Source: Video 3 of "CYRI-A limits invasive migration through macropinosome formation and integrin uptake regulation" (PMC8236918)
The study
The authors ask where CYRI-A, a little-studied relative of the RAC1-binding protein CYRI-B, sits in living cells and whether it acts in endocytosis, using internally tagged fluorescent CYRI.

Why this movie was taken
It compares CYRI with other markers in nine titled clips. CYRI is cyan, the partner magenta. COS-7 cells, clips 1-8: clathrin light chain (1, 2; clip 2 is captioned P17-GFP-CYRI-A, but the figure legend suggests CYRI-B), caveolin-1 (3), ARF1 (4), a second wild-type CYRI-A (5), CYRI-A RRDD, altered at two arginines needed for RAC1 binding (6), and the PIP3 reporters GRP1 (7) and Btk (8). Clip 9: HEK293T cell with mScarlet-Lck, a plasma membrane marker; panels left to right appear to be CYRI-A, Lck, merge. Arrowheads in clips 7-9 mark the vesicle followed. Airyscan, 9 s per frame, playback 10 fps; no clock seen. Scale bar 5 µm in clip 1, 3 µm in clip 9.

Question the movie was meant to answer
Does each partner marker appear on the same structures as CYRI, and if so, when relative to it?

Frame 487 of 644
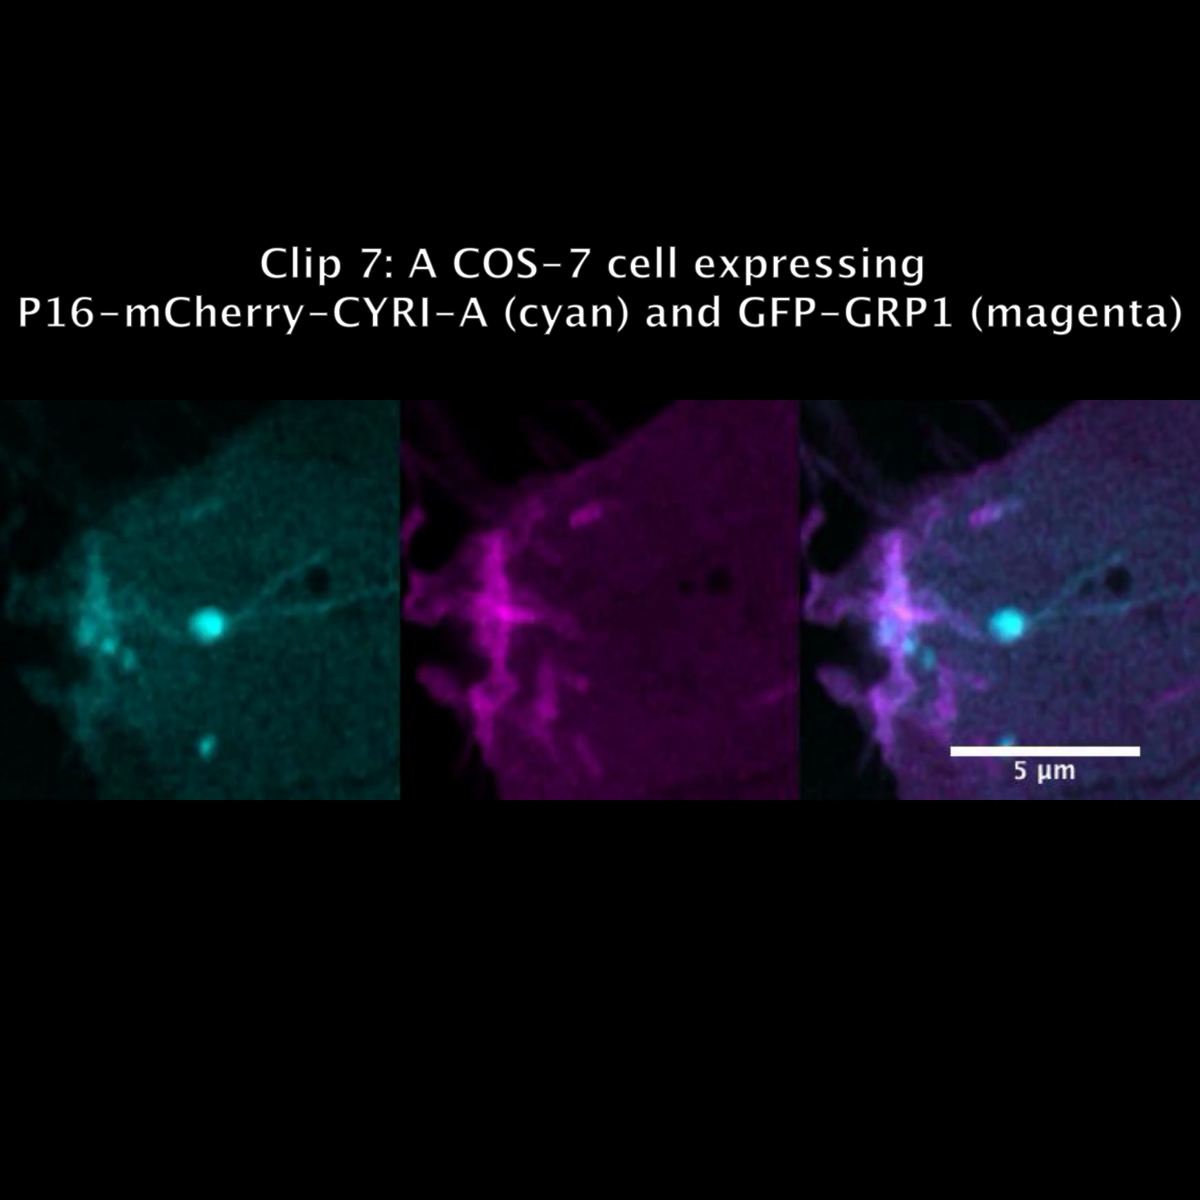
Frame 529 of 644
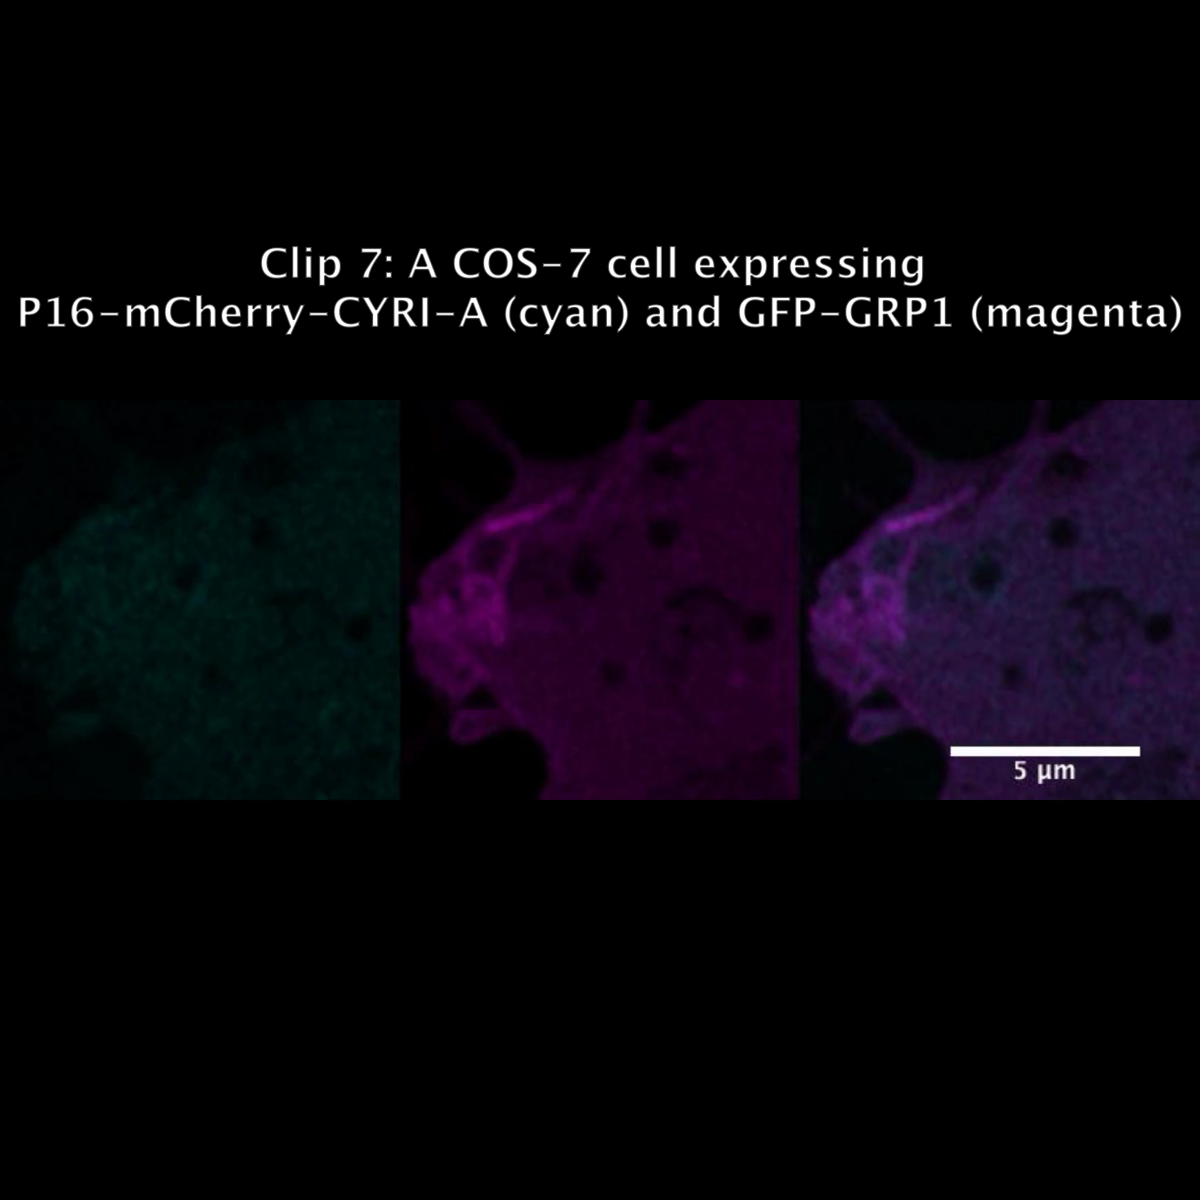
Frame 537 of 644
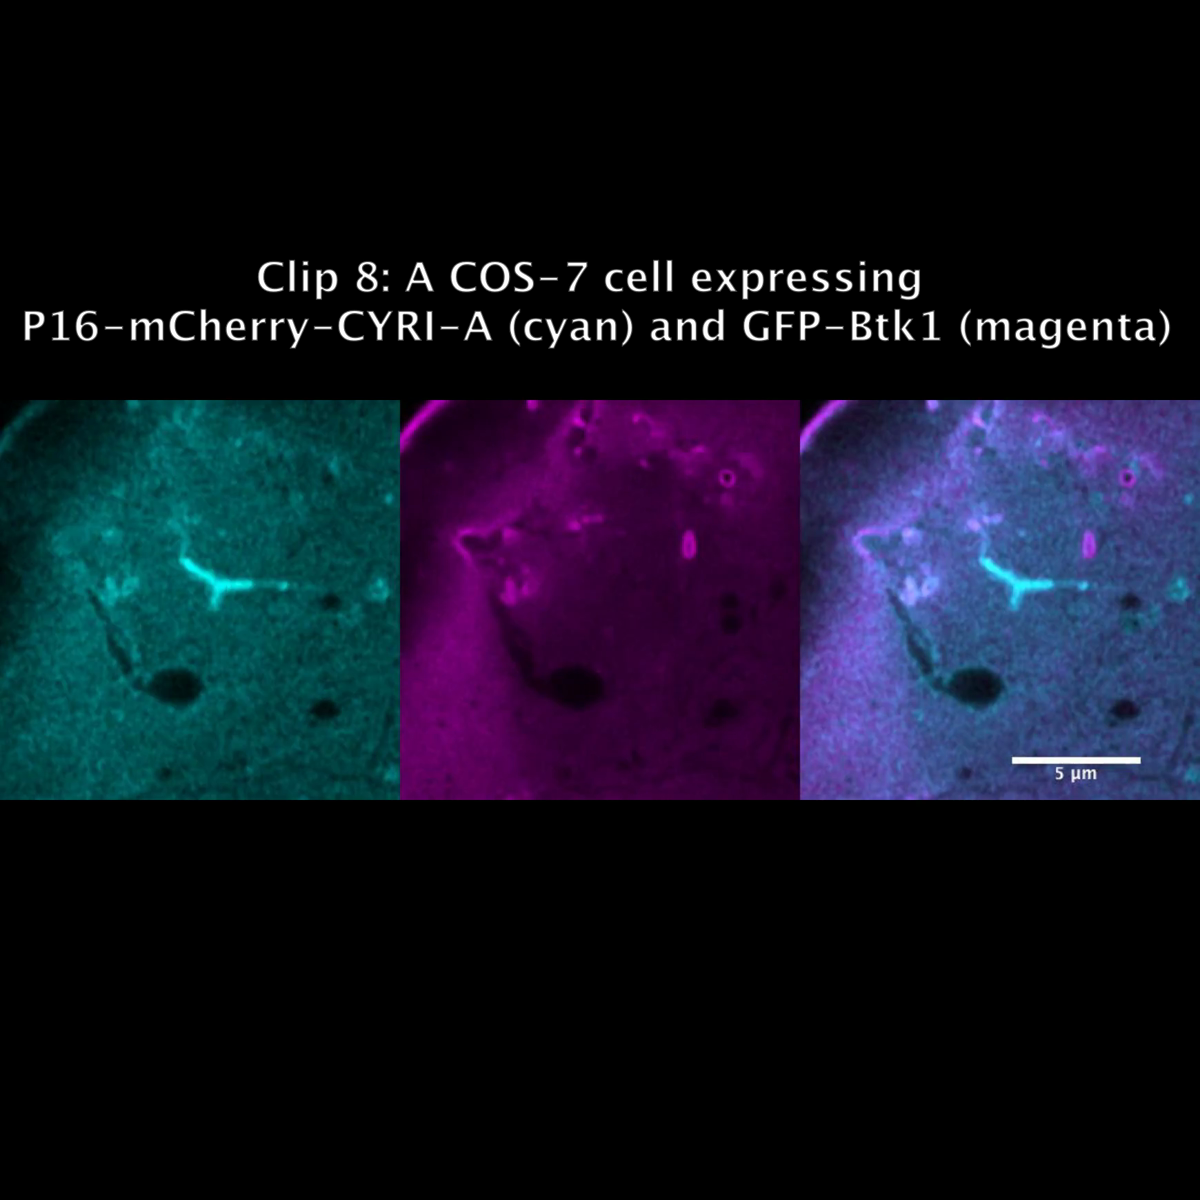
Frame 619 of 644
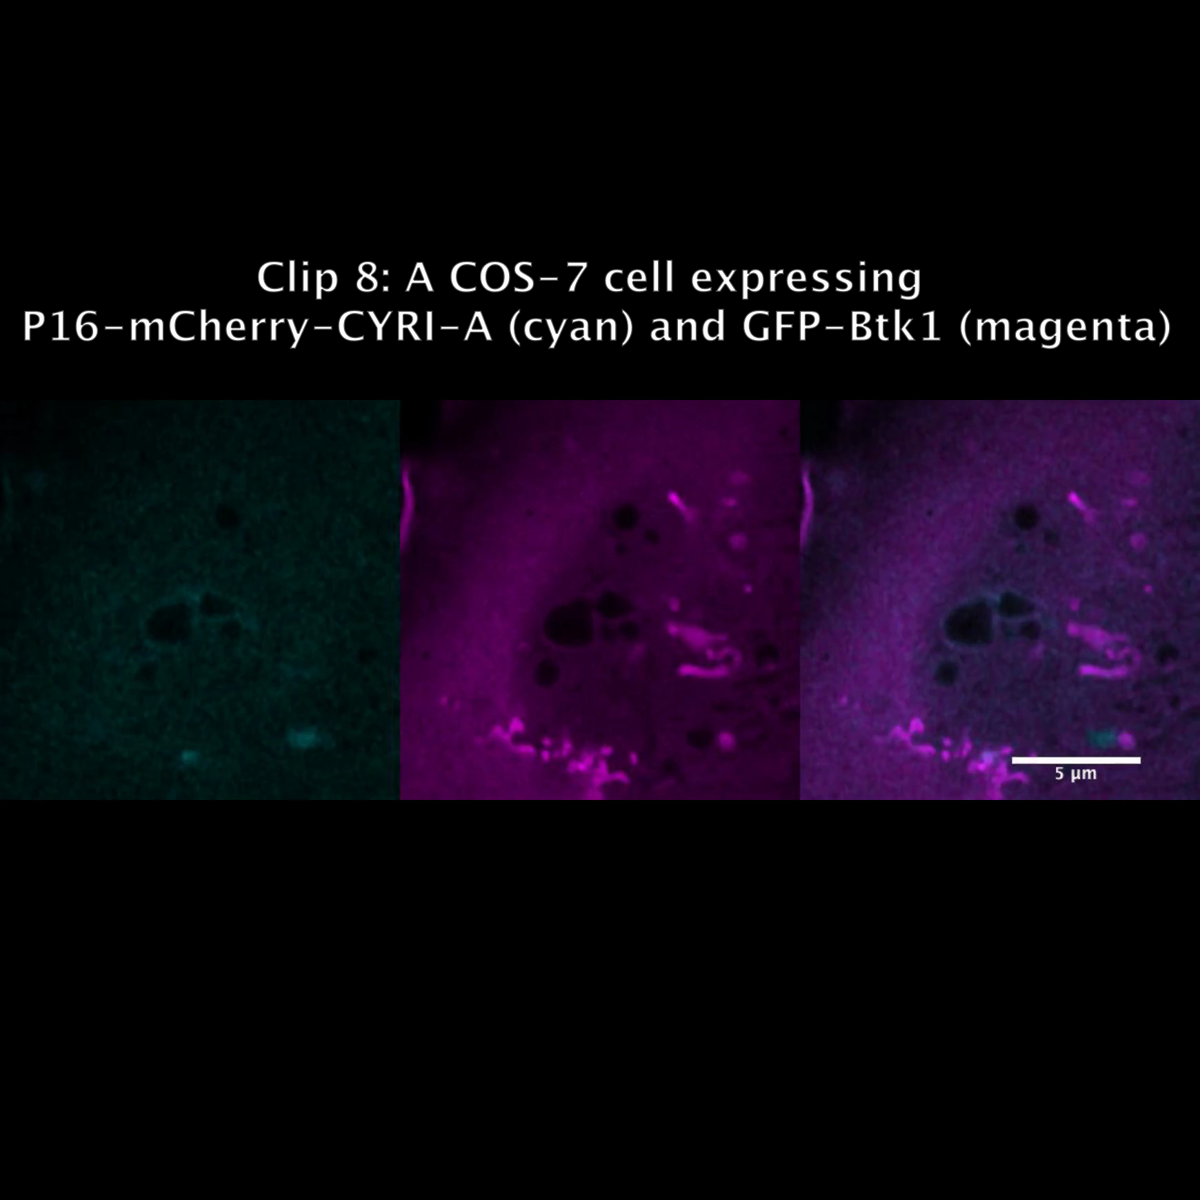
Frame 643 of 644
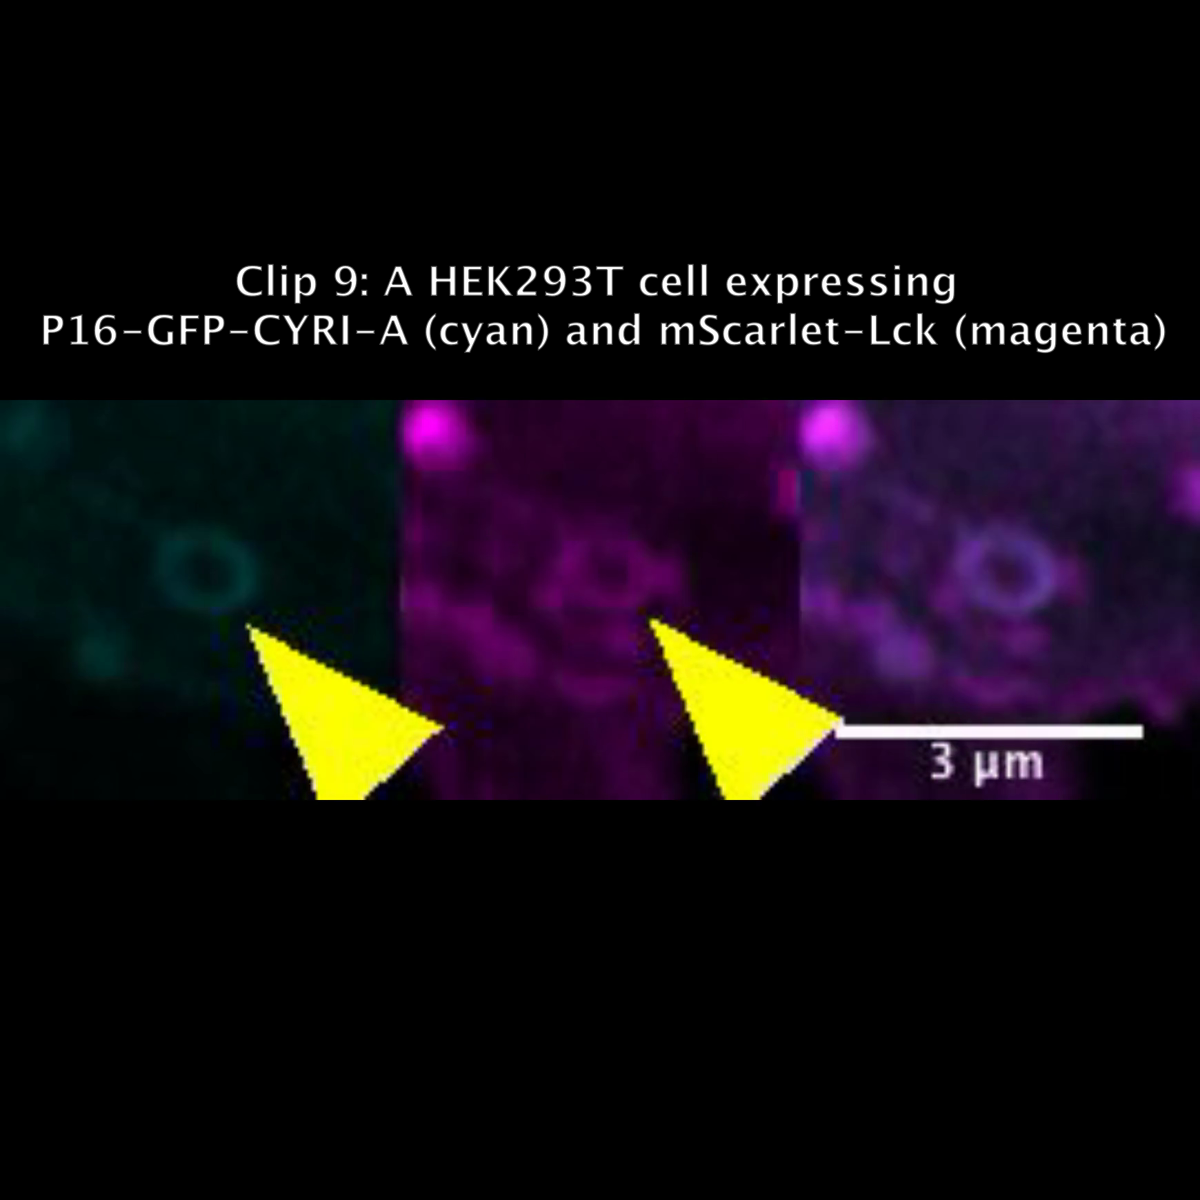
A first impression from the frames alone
The pulsing vesicle may change shape with its signalling state. In the sampled views the vesicle tends to be irregular or angular when bare (tailed at 537, small and jagged with nearby slits at 587, angular at 619) and smoother or rounder when labelled (oval at 551, round at 606). Frame 569 is only partly consistent, since the vesicle is pressed by neighbours. Inference: each PIP3/RAC1 pulse may build and release an actin shell that alters membrane tension, or the vesicle may repeatedly lose and regain volume or exchange membrane with its attached rings. The notes do not examine shape against phase.

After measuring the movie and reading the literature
No clear link between vesicle shape and signalling
One large vesicle in a cultured cell lights up repeatedly with signalling markers and also changes shape, but outlines from 44 frames show no reliable link between its roundness or size and whether the markers are on.

In clip 8 a large vacuole near the edge of a COS-7 cell stays in view for about 13 minutes while the PIP3 reporter Btk lights its rim repeatedly, with CYRI-A following or overlapping. The pulses and the changes in outline are both real. The question was whether the vesicle is angular when bare and round when labelled. Everything below concerns this one vesicle, in 44 frames and one optical plane.

The tests that would settle the mechanism, an actin marker, volume in 3D and inhibitors, cannot be run on this clip. My own first explanation, that pressing neighbours set the shape, was tested and failed: contact was present in 6 of 9 irregular frames and 29 of 35 regular ones. The cause of the shape changes is therefore open.

A bright rim spills light into the lumen, so a simple threshold makes the vesicle seem to shrink whenever PIP3 rises (rho -0.90). I instead followed the rim crest in strongly Btk-labelled frames and the void edge otherwise, with calibration between them.

Mean circularity was 0.913 in 13 bare frames, 0.943 in 14 with both labels and 0.920 in 15 with CYRI-A only. Bare and labelled did not differ (p=0.38), and neither marker predicted circularity, aspect ratio or corrected area significantly. Irregular outlines made up 4 of 13 bare and 5 of 31 labelled frames (p=0.41). Counterexamples are plain: smooth and bare at 543-545, angular with bright CYRI-A at 581, jagged with bright Btk at 593-595. Bare 619 is as circular as labelled 607.

The small differences do lean the claimed way, and the correlation with Btk approaches significance (0.27, p=0.07). With about five pulses and slowly drifting shape, a weak effect remains possible. Area on the CYRI-A crest was 12% smaller at high Btk, but this did not survive the shift test (p=0.14). One clear fold entered the lumen while labelled, at 609-613; an overlapping neighbour could look alike.

Neither of two vesicles measured in other movies gave clean support. One leaned towards the claim but was joining a neighbour; the other showed no difference.

The paper plots one intensity pulse for this clip, and no shape against phase in Figs. S3, 5 or 7. It calls PIP3-labelled cups irregular. The nearest study opened describes irregular, squeezed nascent macropinosomes during actin rearrangement, later round. The proposed link is not shown, and the likeliest reason for it is selection of a few frames.

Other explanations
1. A weak real phase effect, rounder when labelled (15%). For: 0.943 with both labels vs 0.913 bare; irregular 4/13 vs 5/31. Against: p=0.38 and 0.41; clear counterexamples at 543-545, 581, 593-595. The actin-shell or tension cause is untested: no actin marker.
2. Repeated loss and regain of volume (5%). For: CYRI-crest area 12% smaller at high Btk. Against: shift p=0.14, one plane, threshold pulsing is largely blur.
3. Membrane exchange or fusion in step with pulses (5%). For: lumens appear joined near 555 and a fold forms at 609-613. Against: contact does not predict shape; one clear fold; overlap in z is possible.
4. Neighbour contact in general, not phase-locked: a possible cause within the no-link account, but the one test run gave no support.
5. Moving optical section: could contribute to any; no z data.
6. Segmentation artefact: shown for threshold area; not an account of visible corners at 581, which appear in both channels.

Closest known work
Nearest opened: PMC8590015 (Phafin2; passages). Nascent macropinosomes are irregular and look squeezed during the first, usually single, Phafin2 pulse while actin is rearranged, then round. Same: outline changes on nascent macropinosomes near a signalling pulse. Differs: other marker, single pulse, round after it. Nothing new is left standing here beyond an unproven shape series from one repeatedly pulsing vesicle.
PMC8236918 (source; passages opened): irregular labelled early structures, no shape time course in the figures viewed.
PMC12111861 (opened by keyword): 'flash', 'deform' gave no match.
Not opened, abstracts only: PMC9203271 (ion-driven macropinosome shrinkage), PMC8355319 (PI3K and sealing by lattice light sheet).
From memory, leads only, not found in checks: repeated actin flashes on phagosomes.

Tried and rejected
Neighbour contact as the driver of irregular shape: tested, not supported, and the earlier wording withdrawn. Threshold area: label-biased. Edge-to-crest calibration in 8 frames: area ratio median 1.16 (range 1.04-1.35); circularity differences -0.02 to +0.03. Lags ±4: area vs Btk four kept frames later rho 0.58, picked from many lags and open to residual bias, not claimed. Contour failures 561, 563, 583 excluded from the CYRI-crest test. The polar outline cannot follow deep folds, so 609-613 score as rounder than they are. V4 p=0.03 rejected for joining vesicles and tracking jumps.

